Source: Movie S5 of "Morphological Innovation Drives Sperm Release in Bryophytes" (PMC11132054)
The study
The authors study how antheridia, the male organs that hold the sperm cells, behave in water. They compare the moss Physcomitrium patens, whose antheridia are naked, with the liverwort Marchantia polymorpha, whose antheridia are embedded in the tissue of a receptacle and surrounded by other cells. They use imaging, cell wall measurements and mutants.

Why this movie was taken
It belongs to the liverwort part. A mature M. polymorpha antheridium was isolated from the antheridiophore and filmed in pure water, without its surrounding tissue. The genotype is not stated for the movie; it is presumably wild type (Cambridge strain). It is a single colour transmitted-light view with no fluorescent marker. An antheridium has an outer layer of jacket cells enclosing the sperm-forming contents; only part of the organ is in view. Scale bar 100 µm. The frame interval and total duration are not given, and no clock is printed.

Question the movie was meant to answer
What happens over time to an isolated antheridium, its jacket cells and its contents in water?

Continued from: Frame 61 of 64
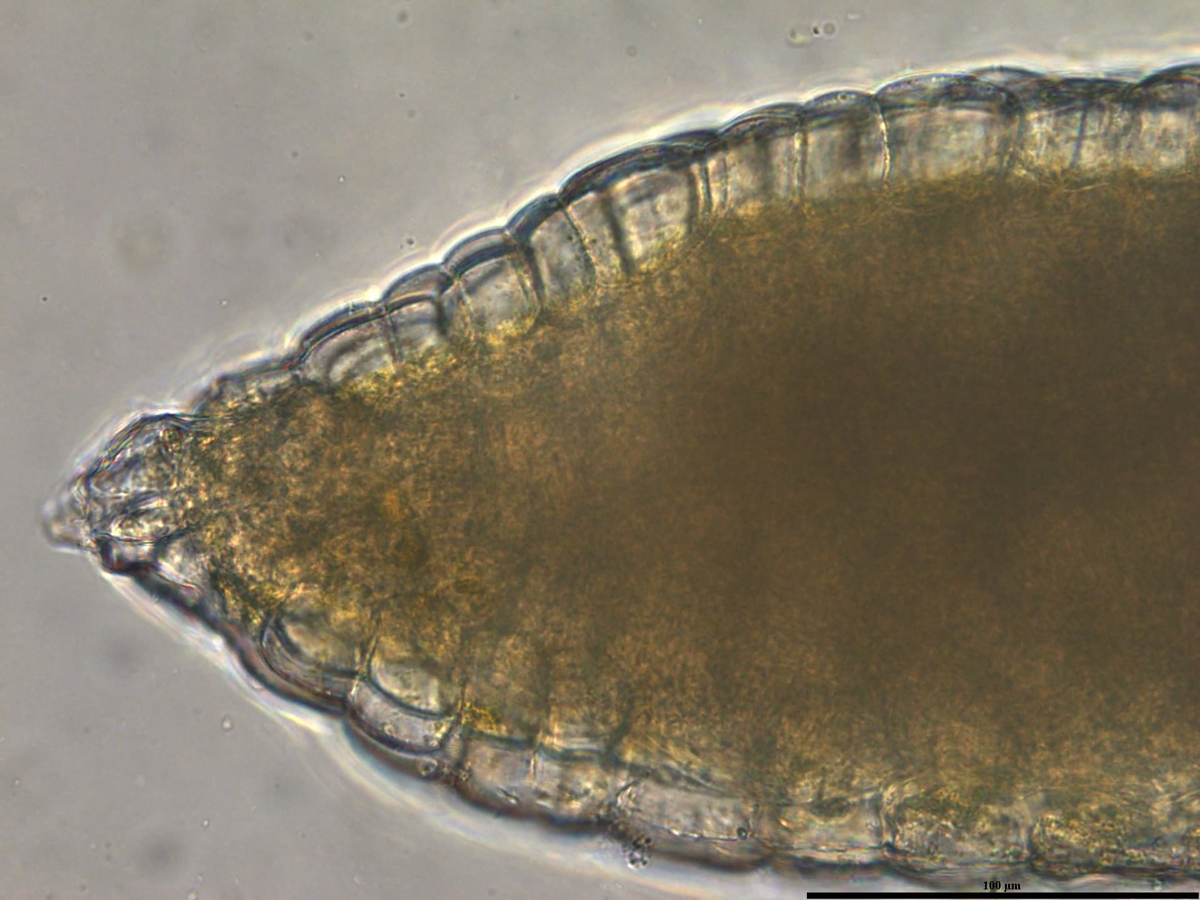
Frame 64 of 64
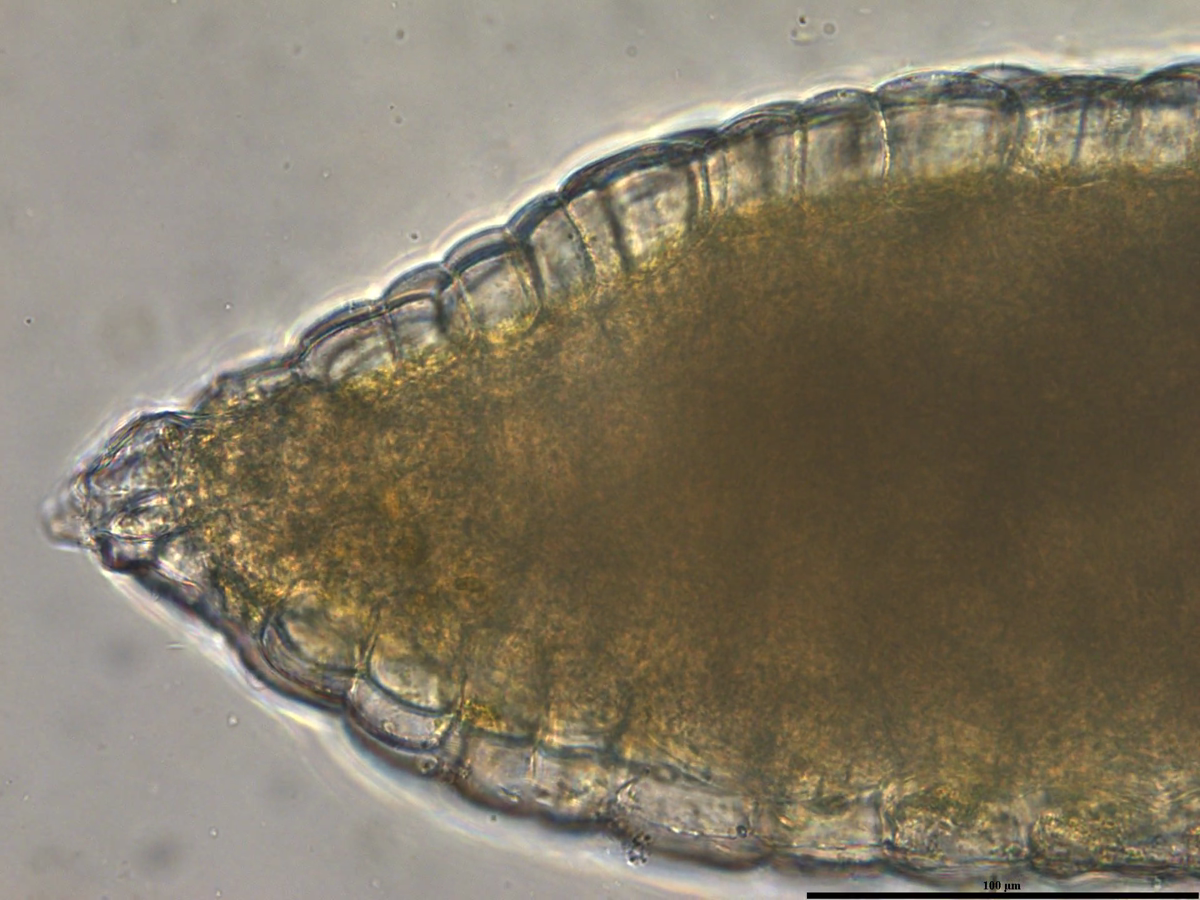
The antheridium ends the movie closed, with its jacket still enclosing the sperm mass. The jacket cells on both flanks keep their depth, side walls and bulging outer walls, and any shift of the organ is under about 1 µm, within its earlier rocking. The granules behind the tip hold their pattern, so nothing is being pushed toward it. A short, faint streak appears in the water beside one flank in the last frame only. It could be a drifting fibre or a lone swimming cell, but no cloud of sperm accompanies it.

Over the whole recording, the jacket cells withstand pure water without bursting or swelling measurably, probably because stiff walls balance their turgor. Water contact alone has not made this isolated antheridium discharge in view. That would fit a need for surrounding receptacle cells to squeeze or open it, but immaturity, too short a recording or an opening beyond the field remain possible, and only an intact organ filmed alongside could separate these.

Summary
The liverwort antheridium is a sac of sperm-forming contents enclosed by one layer of large, clear, probably vacuolate jacket cells. In pure water these cells should take up water until wall tension balances it. From frame 1 to frame 64 they kept their depth, bulging outer walls and side junctions, the tip stayed shut, and no sperm mass emerged in view. Real time is unknown because no clock or frame interval is given.

Frames 1–33 show almost no change; the organ drifts by only about 1 µm. From about frame 37 it slides sideways as one body, reaches about 9 µm from its starting position at frame 51, and then eases back to within about 2 µm by frame 64. Tip, both flanks and contents move together in every interval, and a thread in the water beside the jacket does not follow the outward slide for most of its course. This is probably rolling, settling or a nudge on the unseen part, and it is not evidence of pressure change. A few abrupt steps (frames 41, 49 and 53) could also reflect uneven spacing of the frames. The turgid jacket probably carries its load with very little stretch.

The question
The movie answers partly. In the visible part, the isolated antheridium stays closed in pure water: frames 1, 33 and 64 show the same intact jacket cells, closed tip and dense contents. Any change in width is at most about 2 µm in an organ well over 100 µm wide. By the end it is slightly narrower near the tip and slightly wider toward the base, as a small roll or tilt could produce. The single streak outside in frame 64 is not evidence of release.

In the moss movies from the same study, the naked antheridium has a clear, domed tip and expels a mass of sperm in view; nothing like that happens here. In other work, spermatozoids of this liverwort were collected by placing a whole mature antheridiophore on a drop of water for one minute [PMC9947651], so release from the intact organ is normally quick. Together this fits the idea that contact with water alone is insufficient and that surrounding receptacle cells help discharge. It cannot prove that: there is no intact liverwort organ filmed alongside, maturity and sperm motility cannot be checked, the duration is unknown, and the base is out of view.

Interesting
1. Some jacket cells seem to bulge inward into the contents as well as outward (frames 1 and 64, clearest around frame 51). Their turgor may exceed the pressure of the sperm mass. Confidence is low to moderate, since the overlap of cells in depth could mimic this. Osmotic steps, pressure-probe readings or puncturing single cells while tracking both walls would test it.

2. The tip has small, irregular, crowded cells and a clear projection, unlike the regular jacket. It could be a specialised opening site or a stalk remnant. The difference is clear, but its meaning is uncertain. Whole-organ imaging, wall staining and local indentation, compared with the site of opening in intact receptacles, would tell.

3. The deeper contents look finely streaked, perhaps because sperm are packed in aligned blocks. Their texture is no more changeable around frames 49–52 than in the quiet early frames, so the movie gives no support for sperm beginning to stir. Confidence is low, because depth, focus and compression all affect this texture. Nuclear or flagellar labelling with fast confocal imaging, plus opening the organ by hand to check motility, would separate packing from movement and test maturity.

